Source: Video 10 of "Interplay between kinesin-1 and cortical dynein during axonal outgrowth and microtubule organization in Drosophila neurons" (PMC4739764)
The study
The authors use cultured Drosophila neurons and S2 cells, which grow thin processes when actin is disrupted, to ask how the motors kinesin-1 and dynein affect microtubule arrangement.

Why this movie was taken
It tests forced placement of dynein at the plasma membrane. S2 cells express membrane-targeted GAP43-FKBP (no colour), FRB-GFP-BicD (green; BicD binds dynein) and mCherry-CAMSAP3 (red; marks microtubule minus-ends). Cells spent 2 h in 10 µM Latrunculin B to depolymerise actin; 1 µM rapalog was then added to link FRB to FKBP. The file opens with a title card. Control cells and cells depleted of dynein heavy chain (DHC RNAi) are included. The DHC RNAi section has two panels, "Before Rapalog" (left) and "8min after Rapalog" (right); the control section is probably laid out alike. Whether "8min" marks the start of the right-hand sequence is unsure. Frame interval is not stated for this movie. Scale bar 10 µm per caption, not evident in the frames seen.

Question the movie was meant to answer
Does the distribution of the minus-end marker in the processes differ before and after rapalog, and does this depend on dynein?

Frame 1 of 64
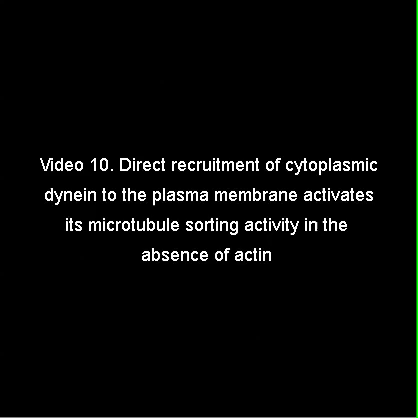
The system is the microtubule array inside the thin processes of Drosophila S2 cells, where two motors are thought to set microtubule polarity. Other work shows that kinesin-1 slides microtubules against one another and can push them outward with minus-ends leading. Dynein held at the cortex steps toward the minus-end, so the microtubule beneath it moves plus-end first. A microtubule with its minus-end toward the process tip should therefore be carried back to the cell body, while one of the opposite polarity is driven outward. This sorting needs a firm anchor, normally thought to be cortical actin, which Latrunculin B removes.

The experiment supplies a substitute: rapalog joins FRB-GFP-BicD, with the dynein it binds, to GAP43-FKBP in the plasma membrane. If anchoring is enough, CAMSAP3-marked minus-ends should leave the processes and gather in the cell body. DHC RNAi tests whether any such shift requires dynein itself, rather than just rapalog or membrane-bound BicD.

No cell is visible yet, so the starting positions of BicD and CAMSAP3 are unknown. The title card, stating that membrane recruitment "activates" dynein's sorting without actin, gives the authors' conclusion, which the cells have still to demonstrate.

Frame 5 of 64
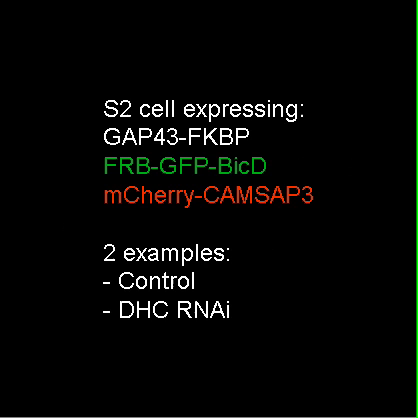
No cell has appeared yet, so the microtubule array has shown no response; the movie only names its three proteins and two examples, control and DHC RNAi. These reporters limit what can be read from the cells. GFP-BicD shows where the adaptor goes, but dynein itself is unlabelled, so BicD at the membrane would show that the rapalog link worked, not that the motor is pulling. CAMSAP3 binds and stabilises free minus-ends, so it marks one end of each microtubule and leaves the rest unseen. Loss of CAMSAP3 from a process could mean that microtubules slid out, or that minus-ends lost the marker or depolymerised; directed movement toward the cell body would favour sliding. The DHC-depleted cell is most informative if BicD still reaches the membrane while minus-ends stay in the processes.

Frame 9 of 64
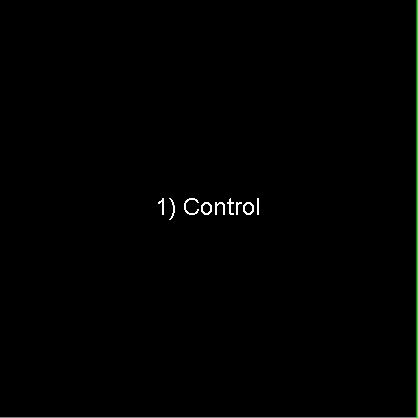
No cell is visible yet, so the microtubule array has still shown no response; the movie has only announced that the control cell comes first. "Control" here should mean a cell that keeps its dynein heavy chain, not one spared rapalog, so this is where the motor can act if membrane anchoring is enough. Before rapalog, BicD should be mostly free of the membrane link, and with actin depolymerised by Latrunculin B, dynein probably has little to pull against. Kinesin-1 sliding would then be largely unopposed, which predicts CAMSAP3-marked minus-ends out in the processes, perhaps at their tips. That starting state matters: if minus-ends were already confined to the cell body, rapalog could reveal no clearance, and the comparison with DHC RNAi would lose its force.

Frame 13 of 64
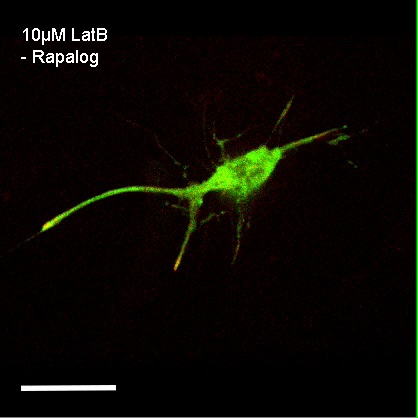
The control cell, with actin depolymerised and dynein not yet anchored by rapalog, keeps many microtubule minus-ends out in its processes. CAMSAP3 is concentrated at the tips of the long process and of the shorter branch near its base, with weaker signal far out in two thinner processes. At least some microtubules there must therefore point minus-end outward, the starting state predicted earlier. Kinesin-1 pushing minus-ends outward, with little opposition from dynein, would produce this, although one time point shows no sliding.

BicD fills the cell body and processes without a clear rim at the plasma membrane, as expected for an adaptor still unlinked to GAP43-FKBP, though such thin processes cannot separate membrane from cytoplasm. BicD is also bright in the swollen tip of the long process; dynein walking toward minus-ends might carry it there, or the swelling may simply hold more cytoplasm. A much thinner BicD-containing thread runs roughly 4 µm beyond that swelling, probably a strand of membrane ahead of the microtubule bundle, so thin threads exist here before dynein is anchored.

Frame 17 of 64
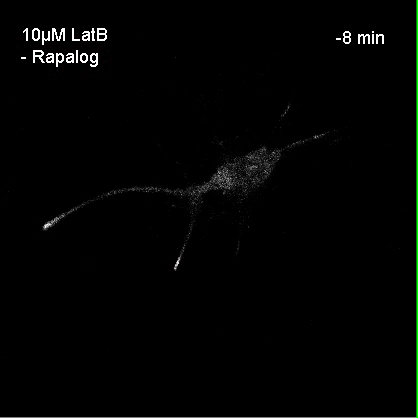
Microtubule minus-ends remain gathered at the process tips in the control cell before rapalog, with no visible shift in the array. The signal now shown alone is almost certainly CAMSAP3, because both main tips outshine the cell body, where BicD was strongest, and the two tips are about equally enriched.

The enrichment cannot simply reflect more cytoplasm, since the branch tip is far thinner than the cell body. It fits CAMSAP3 bound to clustered minus-ends, probably delivered outward by kinesin-1, though nucleation or stabilisation at the tips could also place them there. The dim signal in the shafts and cell body probably mixes unbound CAMSAP3 with scattered minus-ends.

The clock reads −8 min, presumably relative to rapalog addition, so the coming minutes should test whether these clusters stay put without anchored dynein.

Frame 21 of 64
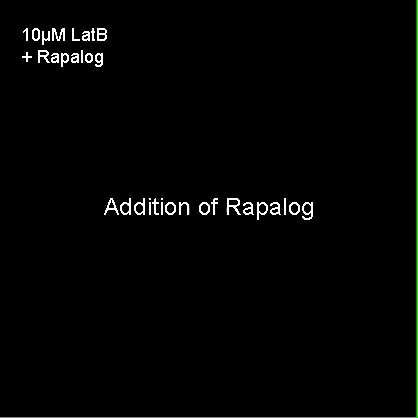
Without anchored dynein, the control cell keeps pushing minus-end clusters outward as its processes lengthen. From −8 to −2 min the CAMSAP3-rich tip of the long process advances steadily, while the tip of the shorter branch travels much farther, roughly doubling that branch's length. Because CAMSAP3 stays at the advancing ends, at least some microtubules there probably move minus-end first, as kinesin-1 sliding would produce. Growth at plus-ends nearer the cell body could also push them out, and CAMSAP3 alone cannot separate the two.

The equal enrichment of the two tips did not last: the branch signal nearly vanishes at −6 min, returns farther out at −4 min and is weak at −2 min. The branch may have swung out of focus, so this dimming is not evidence of minus-end loss.

Rapalog is now added, against a baseline of outward movement; a dynein response should therefore stop or reverse the clusters' advance.

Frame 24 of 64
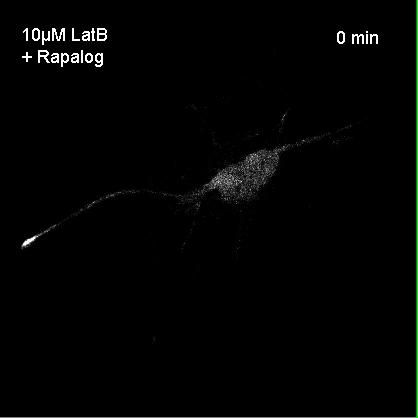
At the moment rapalog is added, the control cell still holds its largest group of microtubule minus-ends at the tip of the long process, so membrane-anchored dynein has not yet had a visible effect. CAMSAP3 there far outshines both the shaft and the cell body, where the signal is diffuse with no bright focus, leaving room for returning minus-ends to show up. A lag is expected, because rapalog must enter the cell and bring BicD to the membrane before any dynein it carries can pull; BicD is not shown here, so that step cannot be followed.

The shorter branch is now a poor test: its shaft is barely traceable and only a faint speck far out may mark its tip. It was already dimming before rapalog, so this loss cannot be credited to dynein. The long process's tip cluster is the one to follow, and movement back along the shaft would be the strongest sign of dynein-driven sliding.

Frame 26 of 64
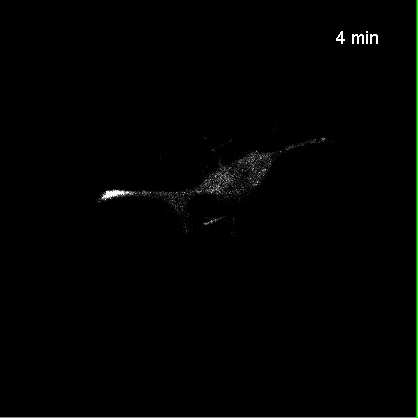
Within four minutes of rapalog, the control cell switches from pushing minus-ends outward to pulling them back, as expected once dynein is anchored at the membrane. The CAMSAP3 cluster on the long process retreats about 1.5 µm by 2 min, then about 8 µm in the next two, leaving the CAMSAP3-marked stretch about half its starting length. The slow start fits the expected lag for BicD recruitment, though that step is not shown.

The cluster stays bright and roughly doubles in area as it moves, so minus-ends are being carried rather than losing their marker or depolymerising in place. The shaft's bend also straightens, suggesting tension. CAMSAP3 does not show the membrane, so microtubules may be sliding inside a process that stays in place, or the whole process may be recoiling after its tip detached. The marked stretch on the opposite side shortens too, and the shorter branch's faint distal spot has gone by 2 min, though it was already near the limit of detection.

A short CAMSAP3 streak appears beside the cell body at 4 min, perhaps minus-ends moving through a side process. The cell body has not yet gained a clear CAMSAP3 focus, so clearance is incomplete.

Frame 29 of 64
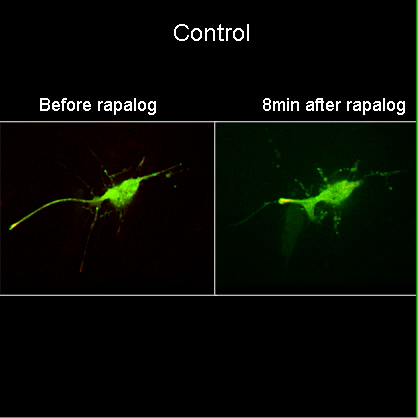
Dynein, probably now anchored through BicD, keeps drawing minus-ends inward, at different rates in different processes. The long process's CAMSAP3 cluster retreats about 2 µm more by 6 min, then stalls outside the cell body. The opposite process loses its CAMSAP3 signal between 4 and 6 min, just as a streak appears where it joins the cell body, becoming brighter and more compact by 8 min. That pairing favours transport over marker loss.

The before-and-after comparison shows BicD alongside CAMSAP3: a thin BicD-positive thread still reaches roughly the long process's original tip, beyond the retracted cluster, and a beaded one marks the opposite process. The microtubules have apparently withdrawn from membrane tubes that stayed attached and narrowed behind them, rather than recoiling with a detached tip. BicD along these threads fits membrane recruitment, but a fine thread and some beading were already present before rapalog, and the cell body shows no clear rim.

The shorter branch behaves differently: its BicD, which filled the extended branch before rapalog, is now confined to a stub at its base. It may have withdrawn whole, although defocused haze nearby leaves room for a branch lifted out of focus. Clearance is strong but incomplete, and DHC RNAi must show whether dynein is required.

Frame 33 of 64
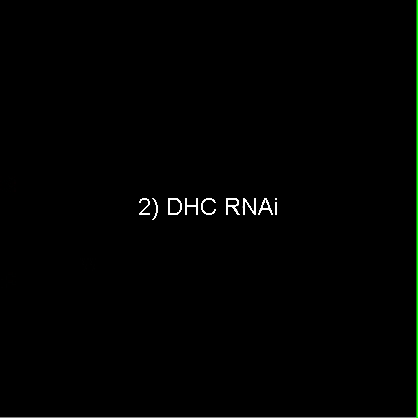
The microtubule array shows no new response here: the control cell's 8 min comparison is simply held, and the movie then announces the dynein-depleted cell.

That cell can separate the motor from its tether. Rapalog should still link BicD to GAP43-FKBP, but with little dynein heavy chain there should be few working motors to pull on the microtubules. If dynein caused the control retraction, CAMSAP3 clusters should stay at the process tips or keep advancing under kinesin-1. Retraction at the control's pace would instead point to rapalog itself, membrane-bound BicD acting through other partners, or a general collapse of actin-free processes.

Two cautions apply. RNAi rarely removes all the protein, so leftover dynein could give slow or partial withdrawal. Depletion also acts for days, so this cell's array may start out different from the control's; the change after rapalog within the cell will say more than its starting pattern.

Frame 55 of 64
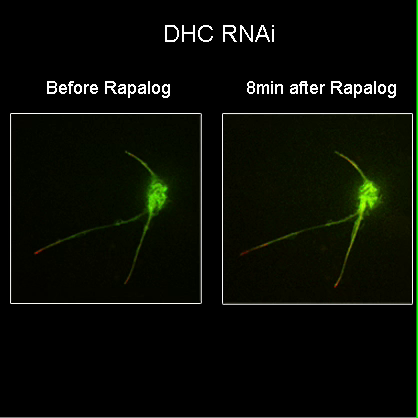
Without its normal dynein, this cell keeps its processes extended after rapalog, and no CAMSAP3 cluster travels back to the cell body as in the control. Its starting state was similar: minus-ends were concentrated at the long process's tip and, more weakly, at the lower one's, and those tips advanced about 2.4 and 1.6 µm from −8 to 0 min, as kinesin-1 sliding would produce. After rapalog the outward advance nearly stops, for reasons the movie does not show.

The two tips then differ. The lower one stays marked to 8 min. The long one is strongly marked through 4 min, then loses most of its CAMSAP3, until a patch 4–5 µm behind outshines it. That patch was already faintly present at 0 min and barely moves, so this looks unlike the control's travelling cluster; minus-end loss, a partial pull by leftover dynein or a focus change could each explain it.

The result weakens the idea that rapalog or a general collapse of actin-free processes withdrew the control's minus-ends, and it supports a need for dynein. BicD shows no clear membrane rim before or after, so the tether's success is assumed. The whole cell brightens abruptly between 2 and 4 min, probably a display change, so the stronger cell-body and lower-shaft signal is not evidence of inward transport.

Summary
Kinesin-1 is known to slide microtubules in S2 cells and neurons (PMC7021487) and can push them outward with minus-ends leading, whereas dynein fixed at the cortex should pull such microtubules back. With actin depolymerised, the control cell kept CAMSAP3-marked minus-ends at its process tips, and the tips advanced from −8 to −2 min. This fits largely unopposed kinesin-1 sliding, although CAMSAP3 alone cannot exclude growth from plus-ends nearer the cell body.

After rapalog, the long process's cluster moved back slightly by 2 min, about 8 µm in the next two minutes, and stalled outside the cell body after 6 min. The opposite process lost its tip signal between 4 and 6 min as a focus appeared at its base. By 8 min thin BicD-positive threads marked both processes' former paths, so the microtubules had probably withdrawn from membrane tubes that stayed attached.

The dynein-depleted cell's tips also advanced before rapalog. Afterwards its processes stayed extended and no cluster travelled inward, although the advance nearly stopped and the long tip lost most of its CAMSAP3 after 4 min. Cortical dynein therefore probably supplies the inward pull, and membrane anchoring can replace actin.

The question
Yes for the control: minus-ends sit at the process tips before rapalog (frames 13–24), then retreat toward the cell body (frames 25–29), though clearance is incomplete. In the DHC RNAi cell the processes keep their length, the lower tip stays marked and the long tip fades without a travelling cluster (frames 50–55), which supports a need for dynein.

The movie answers the first part clearly for this cell and the second partly. It shows one cell per condition, without a vehicle control; in the companion Video 9, a control cell in Latrunculin B alone still has marked tips after 40 min, so withdrawal is not the usual result of losing actin. BicD never forms a resolvable membrane rim, so tethering is inferred, and its success in the depleted cell is assumed. Both sequences run from 0 to 8 min after rapalog, so "8min" labels the endpoint of each comparison.

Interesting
1. The control's vacated processes become thin or beaded BicD-positive threads. Membrane tubes may outlast their microtubules and narrow or pearl without internal support. I am moderately sure that the tubes persist, less sure about pearling, because some threads and beads were present before rapalog and the later display is brighter. Imaging a membrane dye with labelled tubulin would test it.

2. The long cluster retreats roughly 12 µm, with a fast phase of at least 4 µm/min between 2 and 4 min and then a stall. Cortical dynein moves microtubules between Drosophila nurse cells and oocyte at about 8 µm/min (PMC8896832), so the fast phase is within about twofold of a known rate, and the stall needs explaining. Kinesin-1 opposition, crosslinks or crowding at the process base are guesses. Kinesin-1 depletion and photoconverted tubulin, imaged every few seconds, would help separate these.

3. In the depleted cell, the outward advance nearly stops at rapalog and the long tip's CAMSAP3 gives way to a stationary patch 4–5 µm behind. Leftover dynein might balance kinesin-1, or the tip may have lost minus-ends or focus. Confidence is low with one cell; stronger depletion, a vehicle control and labelled tubulin would test it.

